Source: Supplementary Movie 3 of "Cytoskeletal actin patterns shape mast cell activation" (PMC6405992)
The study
The authors let live rat basophilic leukemia (RBL-2H3) cells, a mast cell model, settle on glass coated with TNP-BSA and IgE, which activates them through their FCε receptors, and film the actin network at the contact with the glass.

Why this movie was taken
To follow small actin structures faster than in the whole-cell recordings. Untreated cell stably expressing Lifeact-citrine, which labels F-actin (grey, brighter where there is more label). Extended TIRF-SIM of the basal plane, reaching about 100 nm into the cell, seen in xy. Single panel, 50 frames. The supplement gives 1 s between frames; the printed clock runs 00:00 to 00:49, read here as min:s. The supplement also says about 40 min in total, which does not fit. It lists scale bars of 5 and 1 µm; the unlabelled bar here is probably 1 µm. The exact stage of activation is not printed. The authors call bright actin structures vortices or asters (with radiating filament arms); none is labelled here.

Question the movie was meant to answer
How do the actin structures at the contact with the glass behave from second to second, and where is each kind found?

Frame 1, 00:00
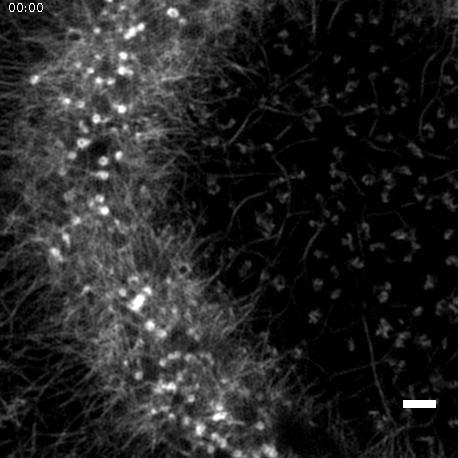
The basal cortex of this RBL-2H3 cell is divided into two territories: a dense actin meshwork and a neighbouring zone where the cortex is largely stripped of filaments. The cortex is a thin F-actin layer beneath the plasma membrane. In mast cells generally, antigen crosslinking of IgE-bound FcεRI triggers Syk-dependent signalling that reorganises this layer, driving spreading and influencing receptor mobility and granule access to the membrane. Nucleators such as Arp2/3 and formins build it, cofilin disassembles it and myosin II pulls on it. Lifeact reports where filaments are within about 100 nm of the glass, and one-second sampling should show how long each structure lasts.

Here, the meshwork forms a broad band that frays into filaments at its margins. Compact actin foci, some ring-like with dark centres, stud the band; these are candidates for vortices, though one frame cannot show rotation. In the sparse zone, a few long, curved filaments or thin bundles cross among many dimmer, C-shaped or clumped patches, roughly 0.3–0.5 µm across if the bar is 1 µm. Their sharpness argues that the membrane there remains near the glass, so the darkness probably reflects thin cortex. The patches might be Arp2/3-built, perhaps at endocytic sites, but no marker tests that.

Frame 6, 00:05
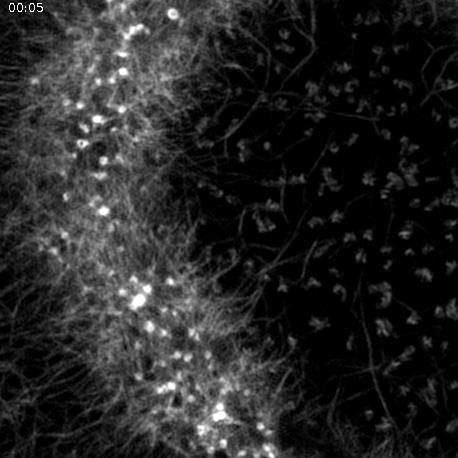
The cortex keeps its two territories while the actin within them turns over at different rates. Patches in the sparse zone change fastest: most alter their outline from one second to the next, and near the lower meshwork margin a hook-shaped patch takes form from empty background within about two seconds. Others hold their site for all five seconds while reshaping. That favours local assembly and disassembly over drifting debris, probably branched nucleation balanced by cofilin-type severing, though movement in and out of the 100 nm layer could contribute.

The long filaments differ among themselves. One near the lower margin scarcely shifts, as if anchored, whereas the arcs nearer the band bend, break up or join into new kinked paths, perhaps pulled by myosin II.

In the band, many foci stay put, including the large cluster and the uppermost ring. Several others dim in place, and the meshwork partly fills a filament-poor gap. These foci therefore seem longer-lived than patch shapes, but rotation still cannot be judged.

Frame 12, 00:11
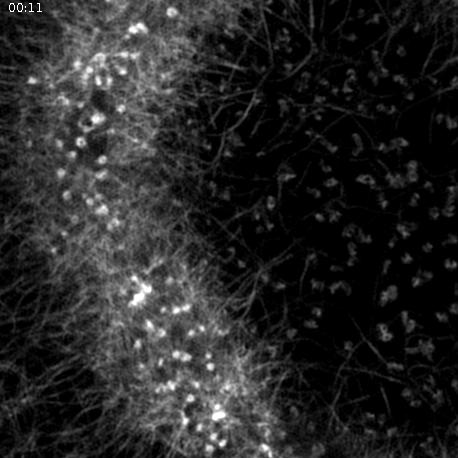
The meshwork is assembling new foci while older ones persist, so the foci form a mixed-age population. Near the upper end of the band, a crowd of small foci, some ring-like, builds up over about three seconds. Beside the large cluster, a short row of foci also emerges and then stays. The cluster holds its site while its parts shift, and a filament streak extends from it into the meshwork by 00:10–00:11. That streak suggests an aster arm, but no rotation is evident.

Around the upper foci, the meshwork thins into dark gaps while the foci remain, whereas another gap lower down fills in. Foci therefore outlast their surrounding mesh, perhaps through crosslinking or local nucleation; filaments drawn inward by myosin II could also open such gaps.

In the sparse zone, most patches have changed shape, though a few sites remain occupied. The long filament earlier called apparently anchored has now largely fragmented or left the imaged layer, so its stability was only temporary.

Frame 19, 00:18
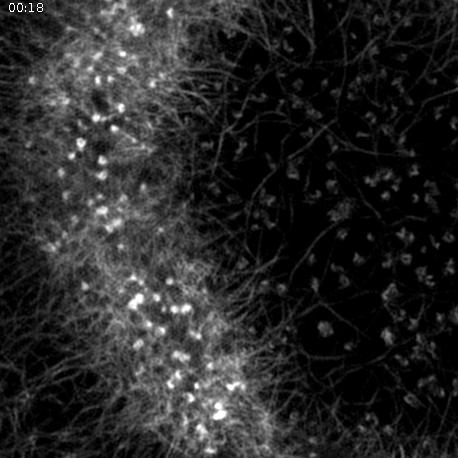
The cortex is remodelling its focal actin structures without moving them, which suggests the foci are held in place while their filaments turn over. The large cluster resolves stepwise into separate compact foci: its bright core stays, the arm above it splits into small points, and the streak I called a possible aster arm fades by about 00:16, so that attachment was brief. The neighbouring row persists. Lower in the band, the actin-rimmed gap closes by about 00:14, while diffuse actin nearby condenses into a short row of foci by 00:16. Local nucleation, or myosin II gathering existing filaments, could do this. The upper ring loses its dark centre and becomes a compact focus with a short tail, so ring and spot may be interchangeable states.

In the sparse zone, long curved filaments become more numerous, probably by formin-driven elongation or by entering the imaged layer. Two broader patches also appear, around 00:16–00:17, one compact and round, one diffuse, perhaps larger branched bursts. Rotation remains undemonstrated.

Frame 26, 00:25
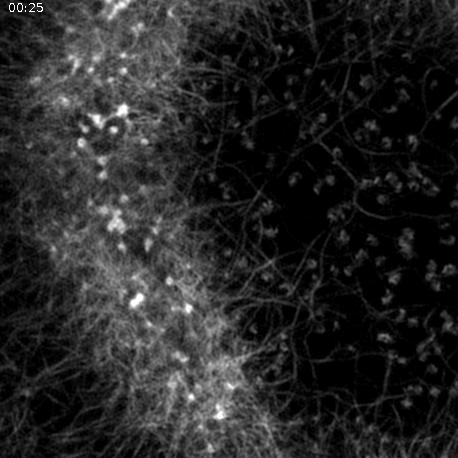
The cortex is losing focal actin along most of the band, while a few foci beside the upper gap strengthen. The number of bright foci falls by roughly a third, from about 75 to 50. From about 00:22 many lower foci dim in place, including most of the row beside the large cluster, so individual lifetimes are limited. The cluster's bright core survives. Because those few upper foci brighten meanwhile, bleaching or defocus alone cannot explain the loss; local severing outpacing assembly is likelier, and nothing shows actin travelling from one end of the band to the other.

Beside the upper gap, which itself fills in by about 00:22, an actin bridge links two foci and both intensify by 00:24–00:25. A neighbouring focus loses its filament tail by about 00:22 and ends inside a filament-poor halo. The focus may draw in nearby filaments through myosin II, or the surrounding mesh may simply disassemble. Further down, a pair of foci becomes a tight group of three or four.

In the sparse zone, the compact round patch disappears, supporting a transient burst, while new long arcs form or enter the imaged layer. Rotation remains unproven.

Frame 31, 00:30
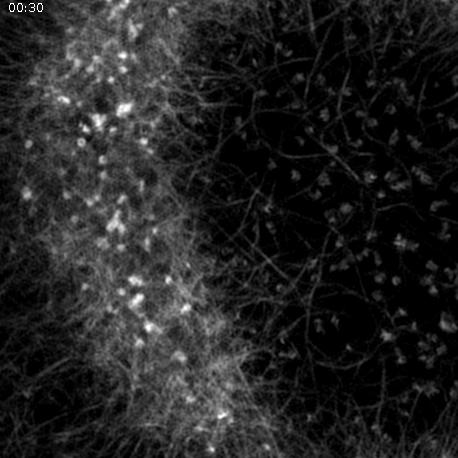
The meshwork is making foci again in the middle of the band, so the loss in the lower half is not shared by the whole band; the lowest stretch keeps thinning, from about 14 bright foci to 10 or fewer. Around the bright doublet, faint spots just above and below it strengthen in place from about 00:27 to 00:30, while the doublet dims slightly but holds its site. Two more foci appear at the band's outer edge, away from the sparse zone. Gradual brightening without visible travel favours local nucleation over whole foci being drawn together.

Near the upper gap, the focus that was a ring until about 00:15 opens into a ring again by about 00:27 and remains one, so a single structure can pass from ring to spot and back. The haloed focus fades as mesh refills its surroundings, which suggests the halo depended on it, though coincidence is possible. The actin bridge also breaks, and the upper gap just above it, which had filled in by about 00:22, opens again at the same place.

In the sparse zone, one long arc disappears after 00:28, while another curves around a patch-poor area. No rotation is evident.

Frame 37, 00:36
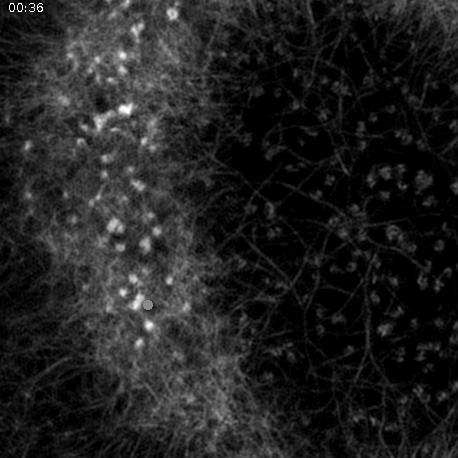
The cortex is thinning out its foci at the lower end of the band while consolidating others mid-band, so turnover is set locally. The bright lower focus nearest the end loses about half its contrast within three seconds, opening into curved filaments as it goes, and two dimmer ones above it fade more slowly while mesh remains, suggesting that focal actin disassembles faster than its surroundings. Above the doublet, a faint elongated spot and its neighbour become compact foci by about 00:33, probably by local nucleation or gathering of filaments. The doublet itself persists; the uniform, sharp-edged disc beside it at 00:36 looks like an overlay, not actin.

Near the upper gap, actin bridges the two bright foci again by about 00:36, so such links can break and re-form. The small ring below opens into an arc.

In the sparse zone, the arc around the patch-poor area comes apart piecemeal: from about 00:32 a long filament takes over its far side, thickens and forks below, while parts of the lower rim are still there at 00:34. Other long filaments cross near a patch group by 00:36, through elongation or entry into the imaged layer. This crossing resembles an aster, but shared assembly is unproven, and no rotation is evident.

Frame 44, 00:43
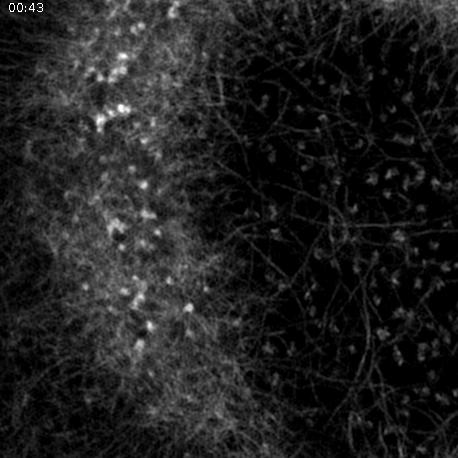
The cortex is converting focal actin between compact, linked and beaded forms, while the upper half of the band shifts toward the sparse zone: the mesh edge facing that zone advances by roughly 0.3–0.4 µm in places as the outer margin thins. The foci do not travel with it, so assembly ahead and loss behind probably move the band. In mid-band, the large focus beside the cluster becomes a filamentous strand by about 00:40, briefly reaching toward the focus above; it then fades while that focus strengthens. Actin may be passed along the strand by myosin II, but independent loss and nucleation would look the same. Higher up, an elongated focus flares into a wedge, then compacts by 00:43. The cluster opens around a dark pocket on one side, and the bridge near the upper gap resolves into a row of separate foci, so a link can become foci rather than simply break. At the band's edge facing the sparse zone, the last focus of the old row, dim since about 00:32, brightens again at its own site by about 00:42.

In the sparse zone, the patches at the aster-like crossing mostly vanish while its long filaments persist, weakening my aster reading: patches and filaments probably turn over independently. The forked filament also survives, and a sharply kinked filament forms at the band's margin from about 00:39. Rotation remains unproven.

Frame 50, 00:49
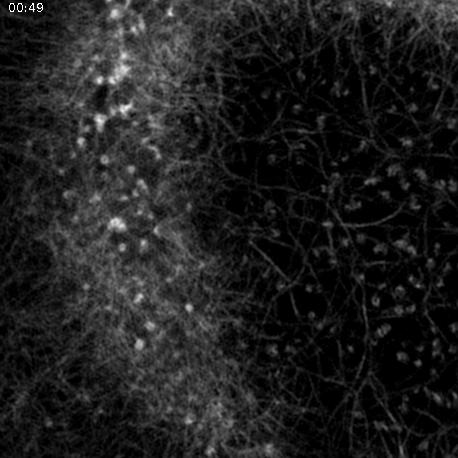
The cortex is opening the mesh around its upper foci and adding foci at the gap's edges. From about 00:46 the upper gap darkens while the rows on both sides persist, and a short chain of foci builds below the lower row. Farther down, a faint spot becomes a small ring by 00:49, again linking spot and ring. Beside the cluster, a focus dims but becomes the apex of a filament fan by 00:48–00:49. This is the clearest aster-like form so far, perhaps made by myosin II gathering filaments or by growth from the focus. The cluster compacts as its dark pocket fills, and new foci appear at the band's lower end.

In the sparse zone, one long, nearly straight filament bows into an arc, so that stretch is probably not held taut; others persist while patches reshape.

Over 49 seconds, bright foci stay within the meshwork, while faster-changing patches and long filaments occupy the sparse zone. Rotation remains undemonstrated.

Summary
The basal cortex of this RBL-2H3 cell keeps a dense actin band beside a filament-poor zone for 49 s, but the balance between them changes. The band weakens, by about a third or more in its lower part, and its bright foci fall from about 75–80 before 00:20 to about 40 by 00:36, recovering only slightly. Meanwhile F-actin in the sparse zone rises by more than half, so bleaching alone cannot explain the change. The band's upper half also shifts about 0.4–0.9 µm toward the sparse zone, brightening on that side and thinning behind. Its foci do not travel (median net movement about 0.04 µm), so local assembly and loss probably move it. They form, dim, return, switch between ring and spot, and link by strands. Arp2/3 nucleation is a likely builder: in HeLa cells such vortices and asters depend mainly on Arp2/3, not myosin (PMC5316839). No marker tests that here, there is no unstimulated cell, and movement through the 100 nm layer may contribute.

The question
The movie answers location clearly and behaviour largely. Bright foci stay in the meshwork band at 00:00, 00:11, 00:25, 00:36 and 00:49. Patches lie mainly in the sparse zone on one side; the band's other margin carries filaments but few patches. Patches change fastest: the sparse-zone pattern loses most of its resemblance to itself within about 5 s, while the band keeps most of its own. Foci have mixed lifetimes: those seen to appear and vanish last a median of about 6 s, yet about a quarter of all tracked foci last 20 s or more, and the mid-band doublet holds its site from 00:25 to 00:49. Long filaments persist for seconds to tens of seconds, bending or breaking. Aster-like arms and tails are brief, the clearest being the fan at 00:48–00:49. Rings are only about 0.2 µm from rim to rim, too fine here to show or exclude the rotation expected of a vortex.

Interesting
1. Foci return to the same sites. Of foci that faded for at least 5 s, 29% reappeared within 0.1 µm over the next 12 s, against 1.5% for nearby mesh points. One ring became a spot by about 00:16 and a ring again by 00:27. Some sites only dimmed, so a remnant may seed regrowth, or a membrane platform may survive. Recurrence is fairly sure; the cause is not. Film Lifeact with Arp2/3, N-WASP or vinculin.

2. Long filaments multiply in the sparse zone without displacing its patches, whose number (about 75–80 in a fixed area) and peak brightness stay nearly constant. Two separately regulated nucleators, such as formins and Arp2/3, would explain this better than competition for a limited monomer pool. The constancy is measured; the nucleators are a guess. Count both after CK-666 or SMIFH2, with myosin controls because SMIFH2 also inhibits some myosins.

3. One dark gap in the upper band opens three times at one place, around 00:11–00:16, 00:28–00:34 and 00:46–00:49, closing or partly filling between, while foci persist at its edge. Foci may gather filaments, or mesh may dissolve over something beneath, such as a granule: cortical F-actin is a barrier to degranulation in RBL cells (PMC4773767). The reopening is sure; cause and function are not. Test with a granule marker, tagged myosin II and blebbistatin.

